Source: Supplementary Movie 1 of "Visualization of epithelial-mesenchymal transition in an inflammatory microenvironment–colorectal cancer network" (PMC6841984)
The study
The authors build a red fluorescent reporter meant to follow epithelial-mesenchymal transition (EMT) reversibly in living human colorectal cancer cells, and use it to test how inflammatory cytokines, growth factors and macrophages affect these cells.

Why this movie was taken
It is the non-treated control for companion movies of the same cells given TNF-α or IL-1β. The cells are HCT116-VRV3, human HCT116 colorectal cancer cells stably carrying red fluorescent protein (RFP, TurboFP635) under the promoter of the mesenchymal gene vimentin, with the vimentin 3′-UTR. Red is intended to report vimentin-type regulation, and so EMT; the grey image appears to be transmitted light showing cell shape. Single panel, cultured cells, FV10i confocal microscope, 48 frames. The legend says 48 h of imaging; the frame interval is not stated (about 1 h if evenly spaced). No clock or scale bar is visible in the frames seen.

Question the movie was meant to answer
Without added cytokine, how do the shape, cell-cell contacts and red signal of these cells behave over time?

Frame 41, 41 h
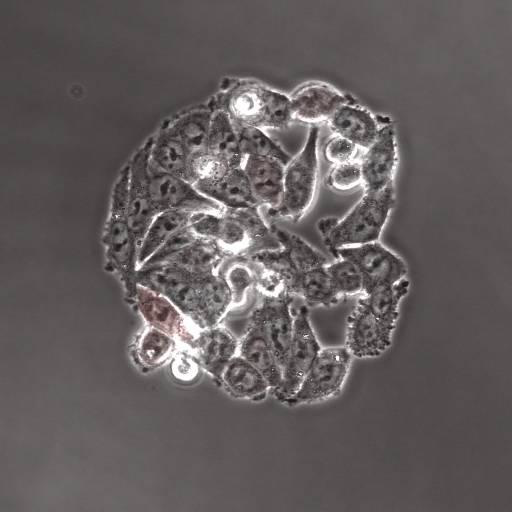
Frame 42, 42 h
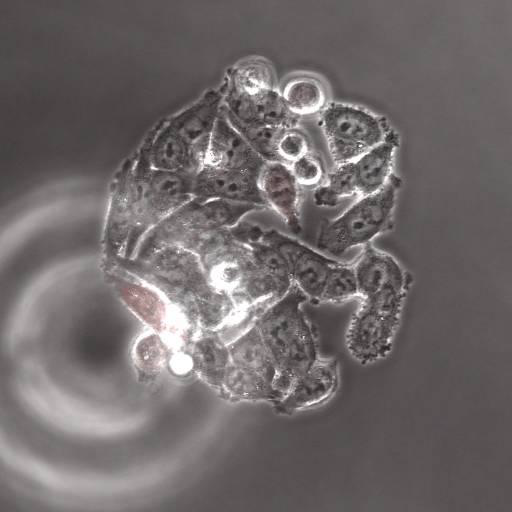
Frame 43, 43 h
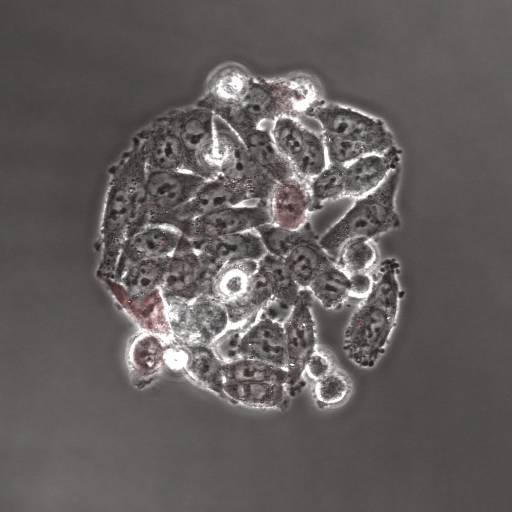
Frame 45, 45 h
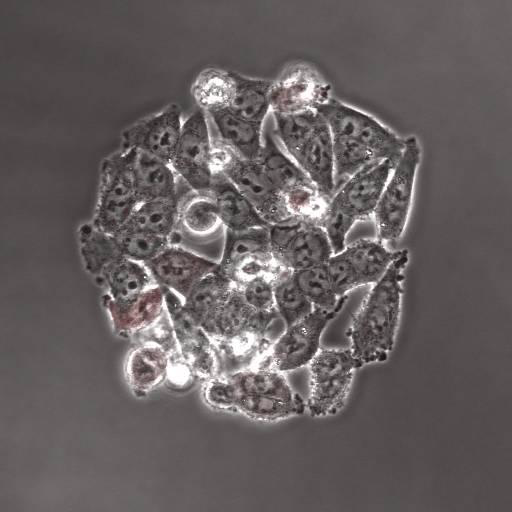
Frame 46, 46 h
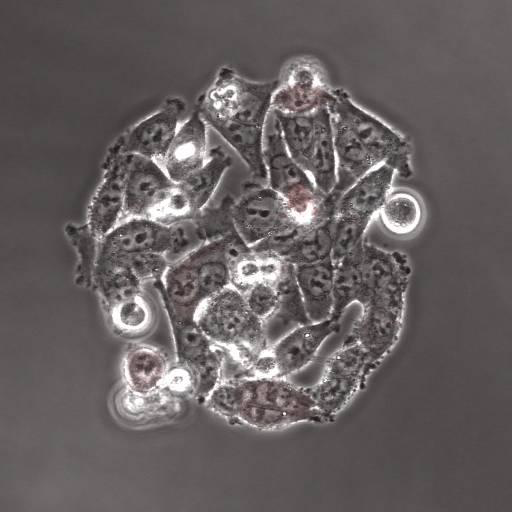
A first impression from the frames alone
One RFP-positive cell rounds up and returns as a single, broad, brighter cell with no visible RFP-positive sister. Seen: the cell compacts at 42-43 h, rounds at 44 h (notes), is a partly hidden RFP patch at 45-46 h, and is a broad polygon at 47-48 h, the brightest attached cell in the movie. It has several dark nucleoli, and its neighbours show little RFP. A normal division should give two daughters with similar amounts of a stable cytoplasmic protein. A possible earlier parallel is the upper RFP sphere at 9 h, followed at 10 h by one clearly RFP-bearing flat cell. Inference: mitotic slippage or failed cytokinesis, unequal inheritance, a hidden sister, or rounding without mitosis. If cytokinesis failed, doubled content could explain part of the total signal but not necessarily the higher concentration, so promoter activity may also have risen. Focus recovery explains much of the hourly jump.

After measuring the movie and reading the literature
Red cell rounds, reappears single; lost sister unproven
In one untreated colon-cancer colony, 1 of 4 followed red cells that rounded up was seen again only as a single, broader, brighter red cell, but hourly single-plane images cannot show whether it failed to divide, hid its sister, or never tried to divide.

The deciding tests could not be run: there is no DNA marker, z-stack, faster sampling or reference colour, and the movie ends four frames after the event.

What is seen is one cell. In an untreated HCT116 island with a vimentin-promoter red reporter, a faintly red cell contracts, is a sphere in frame 44, is half hidden beside a phase-bright lobe in 45-46, and is one broad red polygon in 47-48. Four of four sampled neighbour points are without red in each of frames 47 and 48.

Is the sister missing? Of four red spheres followed here, three later show a second red body, 1 to 5 frames on; the target does not within four. Red cannot be displayed on near-saturated grey, so late-spreading daughters are easily missed. The proposed parallel at 9-10 h is such a case: a ball beside the flat cell reads 9.4 against 10.0 and 8.8 against 7.5 in frames 13 and 15, though only 4.5 against 9.9 in 14. Against a hidden sister, the target's lobe is gone by frame 47, the polygon looks mononucleate, and two readable lobe pixels carry no red.

Do sisters share red equally? Five of seven hand-picked pairs do (0.88-1.00). One TNF pair (0.67) and the only control-movie pair (0.68 and 0.72, dim) do not. A sphere also need not be a division: in Movie 2 a giant cell is round in frame 40 and single afterwards.

Did rounding brighten it? The reporter measure runs 6.2, 9.8, 18.0, 16.8, 13.8, 21.2, 32.3, 33.5 over frames 41-48, so the rise began before the sphere. A patch not seen to round gained 12.5 units from frame 43 to 48, against 15.5 in the target, while another red cell fell after frame 46. Brightening is thus not unique to the target, but its cause is untested. Whole-field phase sharpness is nearly flat across the jump.

I put hidden or overlapping sister at 35%, failed cytokinesis or slippage 28%, non-mitotic rounding 27%, and identity error or unequal inheritance 10%. These are judgements, and none is established. Nucleoli do not help, being multiple beforehand.

The source paper uses the movie as a control; Figs 1 and 2 and the supplement text do not describe the event. The nearest opened paper, PMC10576317, already connects polyploid HCT116 cells with vimentin. What remains is one ambiguous cell.

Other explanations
1. Failed cytokinesis or mitotic slippage, about 28%. For: one large polygon after a sphere; 3 of 3 other spheres gave a second red body, so a single outcome is unusual here. The premise that sisters share red holds only partly: of 7 hand-picked pairs, 5 had ratios of 0.88-1.00 (0.99, 0.88, 1.00, 0.91, 0.93), while one TNF pair gave 0.67 and the single control-movie pair 0.68 and 0.72 in two frames. The control pair reads only 4-6 units, near the red step size. Against: one apparent nucleus, by eye only modestly larger than in frame 41 (not segmented); no DNA marker; nucleoli predate rounding.
2. Rounding without mitosis, about 27%. For: no metaphase plate or furrow resolved; the Movie 2 giant cell is round and then single again within an hour. Against: by eye the sphere resembles others that precede doublets, and frame 45 is two-lobed.
3. Identity switch or merging across hourly steps, about 7%. For: crowded, fast-moving island. Against: red position steps are under about 15 px in frames 43-48.
4. Unequal inheritance, about 3%. For: the 0.67-0.72 pairs. Against: 5 of 7 pairs near-equal and no red in 4 of 4 neighbours, which would need near-total inequality.
Brightness jump: likely a mix of reporter accumulation and flattening into the confocal plane out of the halo (inference). The data do not separate these from a promoter change or doubled content. Phase sharpness is nearly flat in frames 45-47 (799, 801, 837), which argues against a whole-field refocus but does not measure this cell's confocal plane.

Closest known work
Nearest paper opened: PMC10576317 (passages only). Same: HCT116 cells, and high vimentin in polyploid giant cells and their progeny. Differs: arsenic trioxide induction, fixed-cell and population assays, no reporter followed through a rounding. What is left as new is one untreated cell followed through one rounding, with ploidy unknown, so very little.
Seen only as search abstracts, not opened: PMC6721694, live imaging of polyploidy by slippage, cytokinesis failure and fusion in heated cells of other lines; PMC5438690, unsuccessful mitosis and binucleate cells in tumour spheroids; PMC6418128, correlated transcription between sister mouse ES cells; PMC12829991, partition asymmetry in normal and cancerous colon cells by flow cytometry. No report of this exact event was found; searches covered titles and abstracts only.

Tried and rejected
Duplicated frames: consecutive frames 38-48 all differ. Red saturation in the flat cell: none, G about 89-99 plus excess up to about 45. Whole-field refocus as the main cause of the frame 46-47 jump: phase sharpness nearly flat, not supported. Integrated thresholded red (9060 in frame 43, 30592 in 47): not used as total protein because halo, confocal section and red steps bias it. The 9-10 h parallel: not supported as a sisterless case. RKO control Movie 4: a very red cell in frames 1-21 did not round in the frames viewed and looked disrupted by 22, so uninformative. Not done: nuclear segmentation, a full census of red rounding events, and measurement of the frame 47 second body of the upper cell (by eye only).

